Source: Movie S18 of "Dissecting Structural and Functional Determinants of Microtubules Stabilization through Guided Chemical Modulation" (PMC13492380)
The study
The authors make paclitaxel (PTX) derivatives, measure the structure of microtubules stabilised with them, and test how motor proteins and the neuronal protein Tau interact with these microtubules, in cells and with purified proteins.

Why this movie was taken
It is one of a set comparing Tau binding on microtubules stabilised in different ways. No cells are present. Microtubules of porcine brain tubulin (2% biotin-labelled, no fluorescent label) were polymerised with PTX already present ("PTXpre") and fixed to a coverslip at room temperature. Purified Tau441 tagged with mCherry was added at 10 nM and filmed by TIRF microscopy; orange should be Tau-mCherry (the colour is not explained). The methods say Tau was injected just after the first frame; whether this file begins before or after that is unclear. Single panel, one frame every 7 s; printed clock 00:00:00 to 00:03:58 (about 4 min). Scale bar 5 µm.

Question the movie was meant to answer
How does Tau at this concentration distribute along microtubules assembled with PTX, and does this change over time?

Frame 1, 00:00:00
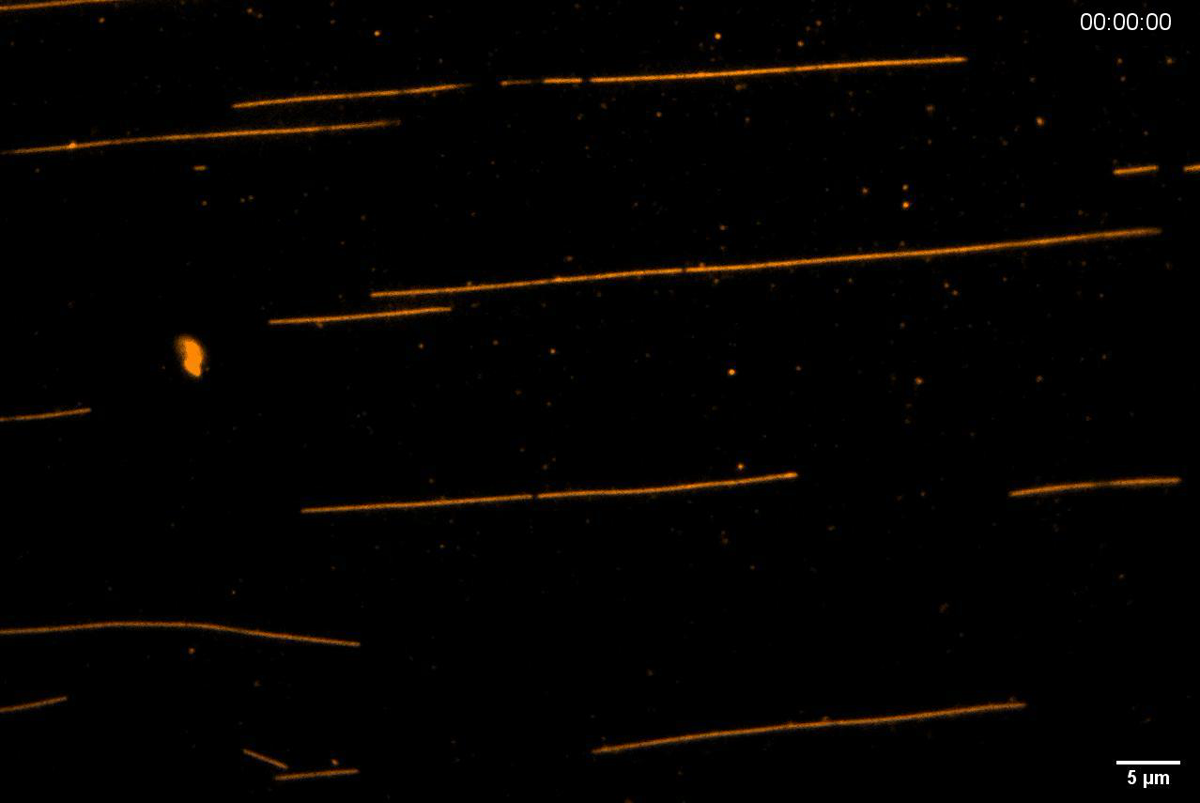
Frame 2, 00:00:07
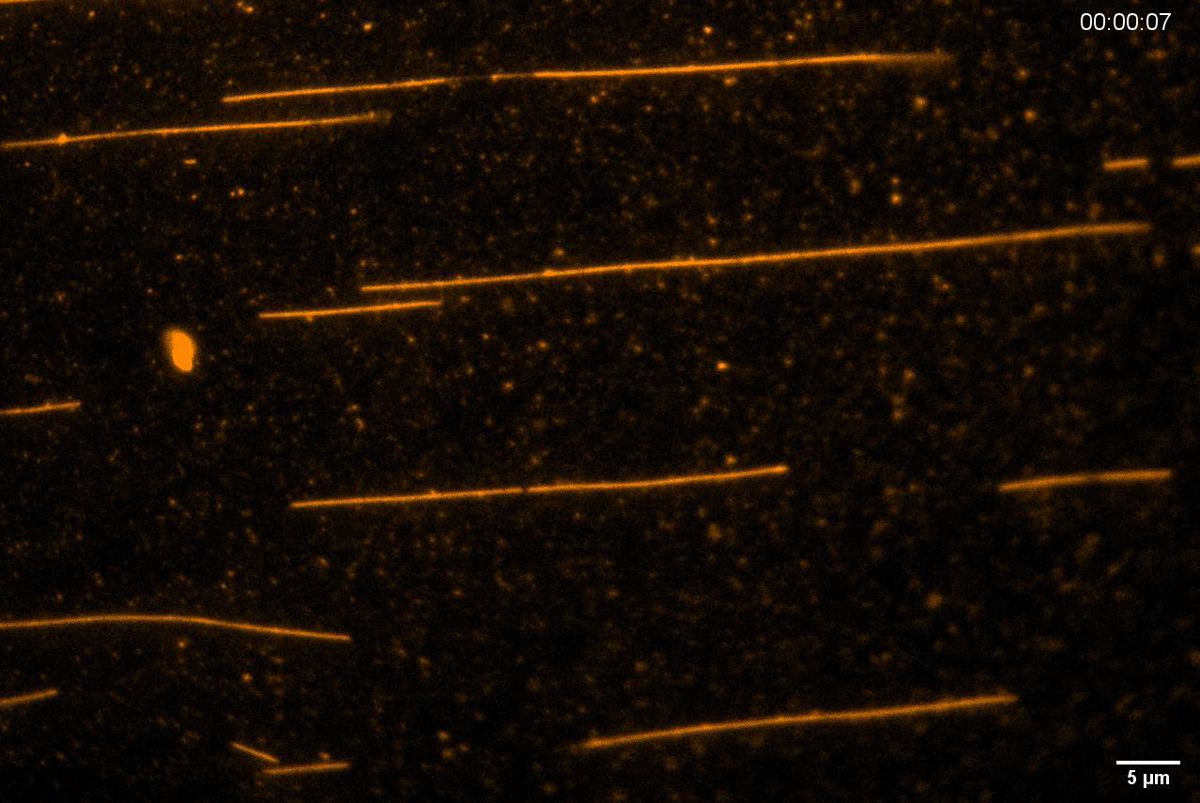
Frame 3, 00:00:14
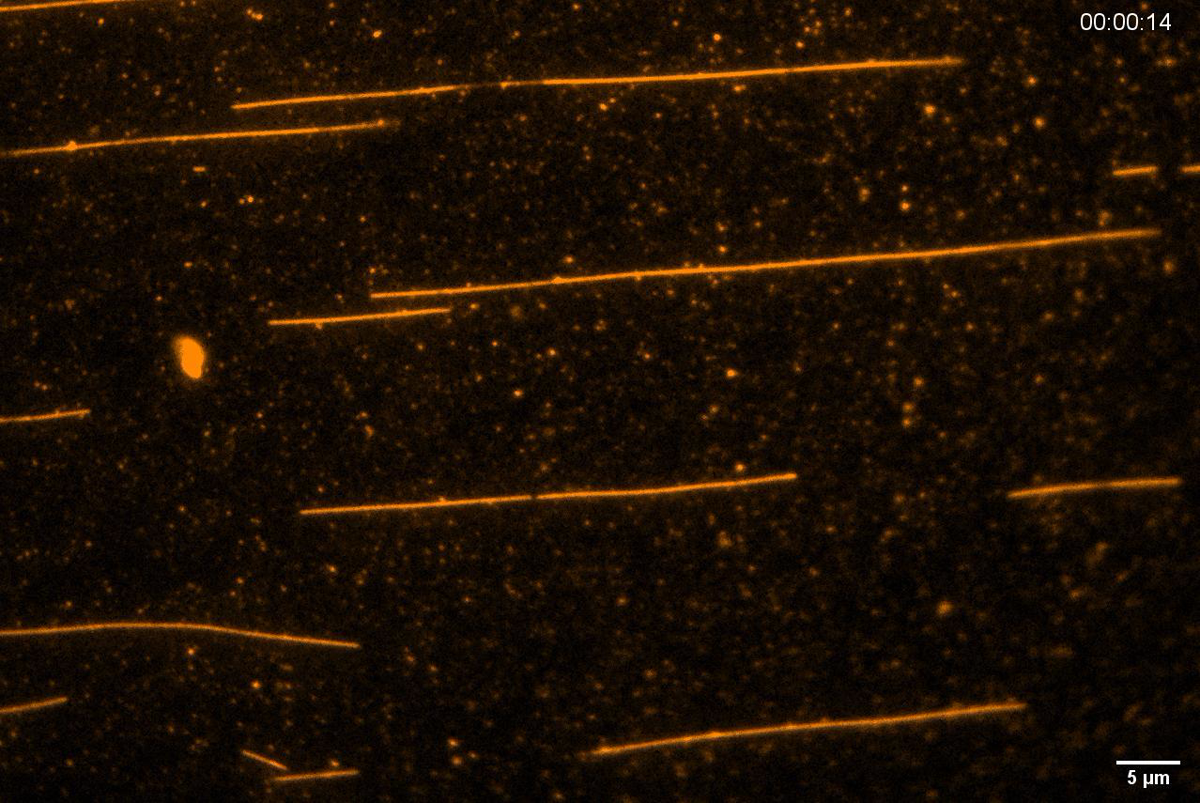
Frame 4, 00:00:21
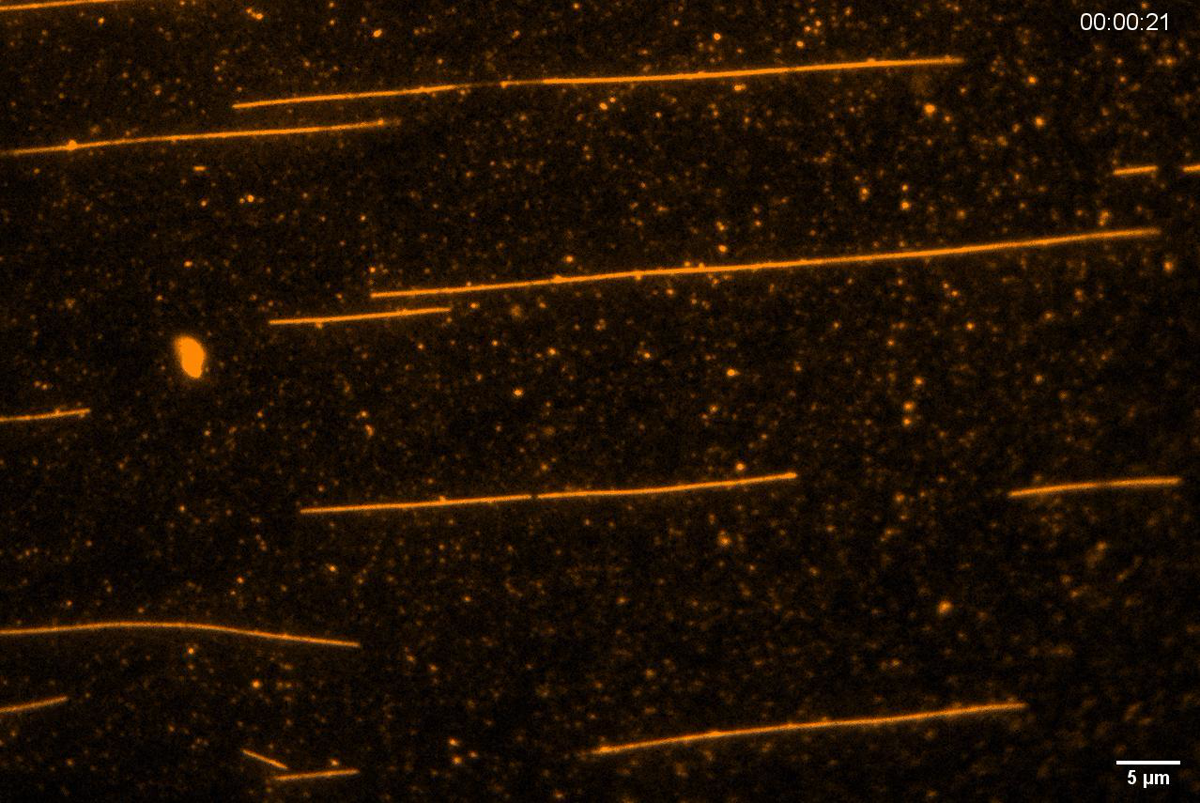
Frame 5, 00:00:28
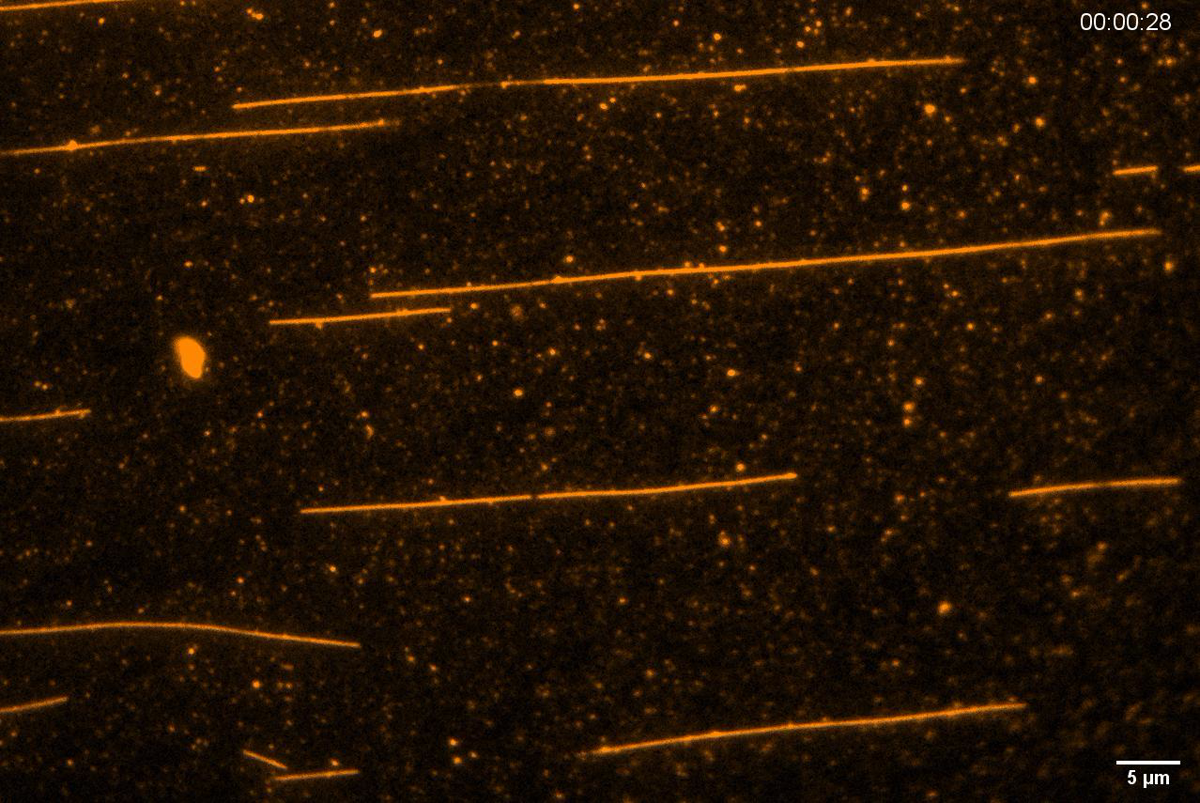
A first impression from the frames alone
A gap inside a fully Tau-coated microtubule stays empty and slowly widens while other gaps fill. Frames: the gap is already present in frame 1. It stays as dark as the glass after similar gaps in two neighbouring filaments close by frame 2, and the notes measured it widening from about 0.45 to 0.7 µm, with both edges drawing back. A Tau envelope next to bare lattice would be expected to advance, so an edge that retreats under dense Tau suggests a real break. Inference: the two new ends may be losing tubulin. Alternatively, if Tau displaces paclitaxel and compacts the lattice (reported elsewhere), shortening of two glass-anchored pieces could tear the filament and pull the ends apart. Light damage is a simpler alternative. Tau-driven tension breaking a tethered microtubule would be worth testing.

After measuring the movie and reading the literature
One Tau-coated microtubule parts at one spot
While the brain protein Tau coated drug-stabilised microtubules glued to glass and the filaments shortened, one of seven measured filaments, evenly coated at first, opened a gap at a single spot that widened over the next seven minutes; why it opened is not known.

One gap, in one of seven measured filaments, is real and widens. It could not be tested whether lattice is missing there, or whether Tau or light caused it: the authors' label-free frames are not in the files, and there is no Tau-free or light-dose control.

In Movie S18 the gap grows from about 0.50 to 0.75 µm, with both edges receding from specks fixed on the glass and its floor at background; growth slows strongly after the midpoint.

Movie S17 shows the same field four minutes earlier. Tau arrives as dots that grow into envelopes, and by 35-50 s the future gap is coated as brightly as its flanks. At about a minute a dip appears and deepens. So this is not a stretch Tau failed to fill, unlike the neighbours' gaps, which are bare lattice between growing envelopes. The pairing also means S18 is most likely the 40 nM step; the deposited labels look shifted.

All six filaments with both ends measurable shorten. After the first minute the loss scales with length, 2.1 +- 0.4%, as expected if Tau compacts a drug-expanded lattice, and marks in two neighbours travel inward. The gap filament shortens least end to end, and its two pieces lose 4.23% and 4.25% when the gap edges count as ends. I favour separation at a weak point during compaction, at about 45%.

Several results go against it. In the gap filament itself, the one usable mark stays still while the nearby end recedes. Texture beside the gap barely moves. The pieces lose twice what the length scaling predicts. Short filaments in another field lose more than compaction allows, and none of seven there breaks. In S18, loss no longer depends on length, and the gap edges recede at 0.031-0.038 µm/min against 0.029 for 13 free ends, so ordinary end loss explains the later widening without pulling.

The main rival is two microtubules lying end to end, supported by a small early sideways step. Light damage is also open.

The text read does not report breaks or shortening. Figures were not supplied, si_001 was not opened, and the si_002 search was uninformative. The nearest papers opened cover compaction and enzyme severing; the 2022 compaction paper was not available. What is left as new is one opening, cause untested.

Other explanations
(a) Two microtubules touching or slightly overlapping end to end, revealed as each shortens: about 30%. For: sideways step 1.3 px at S17 f6-8, later 0.5-0.75 px (controls SD 0.46, but two of 16 controls reach 0.76 and 1.24); site brightness 1.34 and 1.17 at f4-5. Against: no doubled brightness once coated (1.04-1.06). Needs no breakage. 
(b) Light damage cutting the filament, then end loss: about 15%. For: 561 nm exposure every 7 s, and the opening comes after about 8 exposures. Against: no further break in this field during the next 61 frames, nor in 70 frames of S19-S20. No dose control, so not excluded. 
(c) Tau leaving intact lattice: about 8%. Against: raised Tau refilled other bare stretches within a frame but not this one, and signal reaches background. Not excluded without label-free images. 
(d) Drift, focus or display threshold: under 2%. 
For the widening alone in S18, slow tubulin loss from two new ends matches the rate without any pulling.

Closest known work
Nearest opened: PMC13619133 (passages), which states, citing Siahaan et al. 2022, that Tau displaces taxol and compacts the taxol-expanded lattice. Same: Tau envelope with lattice shortening. What is left as new: a single opening in a coated filament during that shortening. PMC13128492 (opened, passages): fissures in envelopes during Tau removal, and katanin severing seen as a gap in Tau signal with loss from the new ends. Same appearance; differs in that here Tau is in excess and no severing enzyme is added. Siahaan 2022 itself: not found in the open search, not opened, and could contain the shortening or breaks. PMC10505170 (abstract only): strain between expanded and compacted segments in gliding filaments, no Tau. PMC13345139 (abstract only): breakage after kinesin damage.

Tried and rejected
First crop missed the filament. Phase-correlation drift replaced by puncta registration. First edge fit used a poor trace and its amplitudes flipped sign; replaced. Texture displacement fields mix with glass puncta and do not prove pulling. A third long2 mark (12.8 µm) jumped and was dropped as unreliable. S19-S20 length fits were poor for B, E and F early on. S16 rejected as a GMPCPP control because it shows envelopes.

